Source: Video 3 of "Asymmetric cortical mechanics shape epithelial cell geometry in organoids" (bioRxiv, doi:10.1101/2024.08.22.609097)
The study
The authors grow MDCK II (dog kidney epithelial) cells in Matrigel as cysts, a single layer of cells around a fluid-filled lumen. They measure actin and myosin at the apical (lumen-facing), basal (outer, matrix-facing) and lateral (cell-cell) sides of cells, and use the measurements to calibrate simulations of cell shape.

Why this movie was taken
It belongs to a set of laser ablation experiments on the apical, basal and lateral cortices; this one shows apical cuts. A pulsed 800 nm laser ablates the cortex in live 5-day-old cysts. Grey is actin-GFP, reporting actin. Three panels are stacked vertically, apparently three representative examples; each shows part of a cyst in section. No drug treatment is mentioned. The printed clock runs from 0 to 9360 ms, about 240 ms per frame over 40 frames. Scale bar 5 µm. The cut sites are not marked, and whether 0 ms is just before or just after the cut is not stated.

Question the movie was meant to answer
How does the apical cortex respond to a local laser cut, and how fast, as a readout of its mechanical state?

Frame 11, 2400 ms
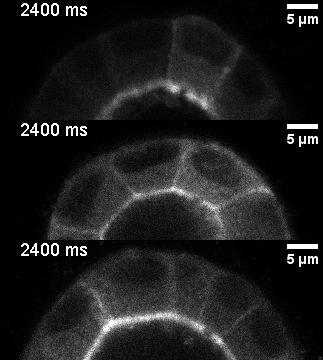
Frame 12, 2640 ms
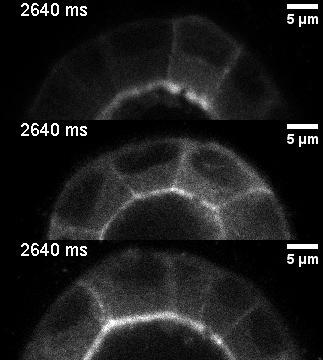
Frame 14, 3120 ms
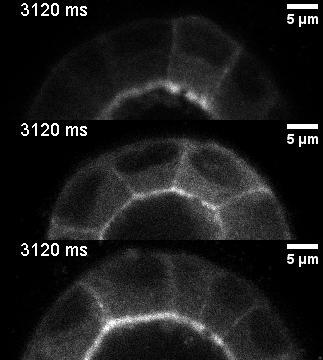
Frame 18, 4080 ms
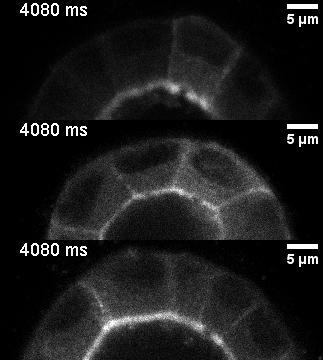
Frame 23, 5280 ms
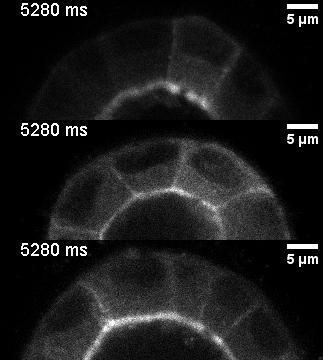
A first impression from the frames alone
Apical gap opens at nearly full size and then stays fixed for 7 s, unlike basal cuts in the same study. Seen: each gap is about 1.5 to 1.9 µm wide in the first frame that shows it, and neither its edges nor the corners move resolvably afterwards. My notes record basal gaps of similar starting size widening by a further 0.5 to 0.9 µm over 7 s. Inference: the most actin-rich surface releases the least movement. Low myosin tension is one reading. The belt could also be a stiff or strongly anchored microvillar layer that does not slide, or the same pulse could bleach a thick belt without severing it. The last two would break the link between small recoil and low tension.

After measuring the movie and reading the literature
Apical laser gaps open without visible wider recoil
In three of three kidney-cell cysts, a laser hit on the lumen-facing actin layer left a gap that hardly widened over 7 seconds and did not push the neighbouring actin outward measurably, unlike the outer layer, but the movie cannot tell a weakly recoiling cut from a mostly bleached one.

In MDCK cysts the lumen-facing cortex is rich in actin and poor in myosin. The paper cuts it with a pulsed laser and reads gap opening as tension. The first reader noticed that apical gaps are nearly full size when first seen and then stay put, unlike basal gaps.

That is right in 3 of 3 apical cysts. Gaps of 1.4-1.8 µm grow by only 0.07-0.12 µm over 7 s, while 6 of 6 basal cuts widen by 0.43-0.74 µm with the same code. The finding is ordinary in one sense: Fig. 5b-c already plots the apical plateau and the larger basal opening. 'Fixed' is also too strong in general, since the published apical mean rises for about 1.5 s and one high-speed apical cut widens for about 20 s.

I then asked whether the neighbouring cortex moves when the gap appears. In 6 of 6 apical windows it shifts by less than 0.1 µm, although a 0.2 µm shift of the whole flank would have been detected. In 5 of 6 basal cuts the flanks separate at once by 0.36-0.99 µm; the sixth moves only later. The limit is important: a 0.3 µm recoil dying out within 1-2 µm of the gap would have been missed in every apical cyst. So wider apical recoil is excluded in these three cysts, local recoil is not. Lateral cuts are mixed, with 2 of 3 left flanks shifting.

A deliberately bleached apical cortex also shows a gap of constant width, 2.6 µm for 7 s, in the one example available. Part of each apical gap may therefore be the laser's own mark. If so, dividing first gap by frame time, as the paper's legend implies, adds a spot-size offset to the velocity; our gaps would give 5.7-7.6 µm/s. The first gap of about 1.15 µm at 80 ms in the fast recording points the same way. This is inference. The footprint was not measured, and a brightness jump at frame 11 makes the true delay uncertain.

The cause remains open. Incomplete severing, anchoring or friction, and low tension all fit. Gap refilling (4, 16 and 6% by 7 s) straddles the bleach example's 13%. A membrane dye, graded power and post-cut phalloidin would be needed. Figure and caption also disagree on the basal reporter.

The nearest opened work, PMC10366990, already warns that weak pulses only bleach and measures surrounding displacement. What is left as new is small: apical flanks that do not shift in 3 of 3 cysts, and a doubt about the size, not the direction, of the apical-basal ratio.

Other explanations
None is separated from the others by this movie.
1. Bleaching or incomplete severing of a thick belt (about 0.35). For: resembles the FRAP gap; sub-apical cytosol undisturbed and a faint ridge remains; power set by trial and error. Against: refilling by 7 s is 4% and 6% in 2 of 3 cysts (16% in the third) versus 13% in one FRAP example of different spot size and microscope; apical widening in Supp. Fig. 4b.
2. Truly cut, but anchored, stiff or high-friction cortex so recoil is local and short-ranged (about 0.3). For: a check leaves exactly this open; slow apical actin turnover (Fig. 4g-h). Against: no direct test.
3. Truly cut, low apical tension, the authors' reading (about 0.35). For: lower apical myosin in the text. Against: assumes equal damping and confirmed severing, neither shown.
4. Geometry or reporter, adding to any of these: a point cut in a sheet opens less than one in a bundle; Fig. 5a and Supp. Fig. 4 label the basal example MRLC-GFP while the Movie 4 caption says actin-GFP.

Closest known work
Nearest: the source preprint (opened), which plots the same plateau and the same apical-basal contrast. 
PMC10366990 (opened in passages), Drosophila recoil protocol: too little power only bleaches without rupturing the cytoskeleton, and recoil is measured from displacement around the cut against a pre-cut control. Same principle as the flank test; different tissue and no apical-basal comparison.
PMC8460836 (opened in passages), MDCK spheroids: cytoskeletal inhibitors barely change lumen shape; no laser cuts in the passages read.
Seen as abstracts only: PMC6424563, PMC4592969, PMC6218478.
Left as new: only the measurement that apical flanks do not shift by 0.2 µm or more in 3 of 3 cysts, and the resulting doubt about the first-distance velocity.

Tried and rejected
Claim that apical recoil is absent (at most 0.2 µm in total): withdrawn, because decaying recoil is invisible to the flank test. Claim that lateral flanks do not move: withdrawn, 2 of 3 left flanks shift. Drift as the cause of the apical-basal difference: rejected, null shifts small. Line-integral loss as a severing test: not discriminating, 0.70-0.78 apical versus 0.63-0.77 basal. Gap refilling as a bleach test: ambiguous. Lumen-speck decorrelation to time a pause: confounded by the cut, not used.

